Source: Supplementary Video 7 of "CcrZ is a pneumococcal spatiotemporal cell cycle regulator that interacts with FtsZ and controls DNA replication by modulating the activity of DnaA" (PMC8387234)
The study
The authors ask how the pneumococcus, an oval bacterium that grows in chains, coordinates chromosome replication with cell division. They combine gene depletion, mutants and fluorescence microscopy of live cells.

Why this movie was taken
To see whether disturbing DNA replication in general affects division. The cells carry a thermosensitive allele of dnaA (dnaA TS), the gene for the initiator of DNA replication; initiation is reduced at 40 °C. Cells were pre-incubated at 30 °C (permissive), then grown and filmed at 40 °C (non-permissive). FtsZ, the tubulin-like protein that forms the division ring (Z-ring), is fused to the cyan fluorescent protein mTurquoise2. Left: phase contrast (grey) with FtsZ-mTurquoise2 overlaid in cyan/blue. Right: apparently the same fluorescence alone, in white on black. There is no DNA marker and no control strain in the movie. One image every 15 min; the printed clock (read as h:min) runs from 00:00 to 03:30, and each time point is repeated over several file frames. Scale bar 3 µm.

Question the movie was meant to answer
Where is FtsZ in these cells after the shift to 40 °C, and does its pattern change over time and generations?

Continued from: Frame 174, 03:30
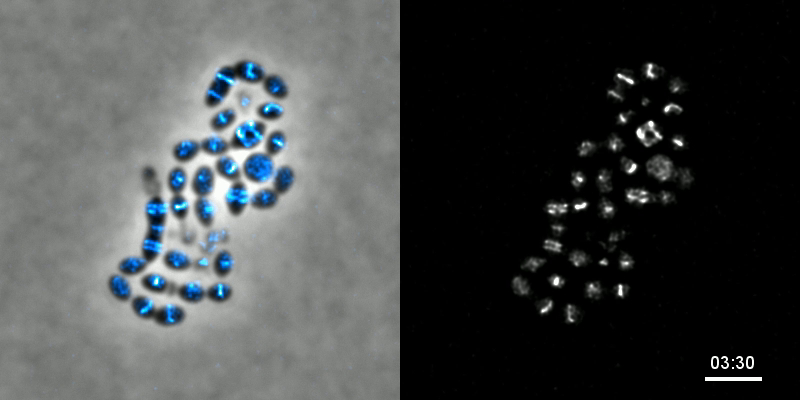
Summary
The pneumococcus divides at a midcell FtsZ ring, which directs septal wall synthesis; FtsZ then moves to the equators of the future daughters. At 40 °C the dnaA TS allele should reduce replication initiation, while rounds already begun can probably finish. At 00:00 six linked cells each carried one central ring. They made two fairly synchronous rounds, giving twelve daughters by 00:15 and about 23 by 01:00. Uneven FtsZ at 00:15-00:45 soon resolved into single rings, so it was staggered relocation. From 01:15 the third round slowed and lost synchrony. Growth slowed too: the cells' combined outline gained nearly 40% per 15 min until 00:30, about 13% by 01:00, and almost nothing after 02:45. Living cells peaked at about 31 from 02:15 to 02:45. One cell divided unequally by 02:30, and two widened. The first lysis came by 01:30 and six cells were lost by 03:15, offsetting late divisions. About 28 remained at 03:30, some with crisp rings. Gradual loss of replication, disturbing chromosome-guided division, could explain the delay, since chromosome segregation helps place the Z-ring in pneumococcus (PMC8687745), but the movie does not show chromosomes.

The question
FtsZ starts as one ring across each midcell (00:00) and still does so in almost every daughter after two rounds (01:00, with one three-banded cell, a normal late stage). Its pattern then changes over later generations: off-centre bands and patches at 02:00, a loop and a near-filling mesh in the widest cells at 03:00, and parallel doublets or diffuse signal beside normal rings at 03:30. Cells with diffuse FtsZ rise from none of 23 at 01:00 to about 6 of 30 at 02:00, 8 of 29 at 03:00 and 15 of 28 at 03:30. The movie clearly shows this progressive delocalization, about two and a half doublings of cell number into the movie. It only partly shows true mispositioning, because relocation and tilted rings mimic some patterns. In the paper's companion movie at 30 °C with another FtsZ label, cells go from four to over twenty in a little over 3 h with FtsZ in bands and no visible lysis; that is a useful reference but differs in temperature and strain. The cause cannot be assigned to replication without a matched control or DNA marker.

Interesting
1. FtsZ doublets form in both halves of the first ghost's neighbour while its septum, stalled at a shallow waist since about 02:30, is unfinished (03:30). Septation may lag behind FtsZ relocation, or the doublets may be abnormal paired rings. Moderately sure of the pattern, unsure of its meaning. Test: image FtsZ, MapZ and a DNA marker in 3D, with pulse-labelled wall synthesis.

2. One cell swells to a near-sphere about 1.3 µm across, against about 0.75 µm for typical cell width, while FtsZ changes from arc to patches to mesh (02:15-03:30). It may have lost its division axis, with wall growth becoming undirected; FtsZ-depleted pneumococci also become enlarged spheres (PMC8687745). Fairly sure of the swelling, unsure which comes first. Test: film faster with fluorescent D-amino acids and a nucleoid marker.

3. Lysis begins at 01:30 and strikes cells with and without clear waists; twice only one of two joined compartments empties (02:15, 02:30). Replication stress may misregulate wall enzymes or autolysins, but heat or light could contribute. Sure of the losses, unsure of the trigger. Test: compare dnaA TS with wild type at both temperatures, with and without lytA, plus unilluminated controls.

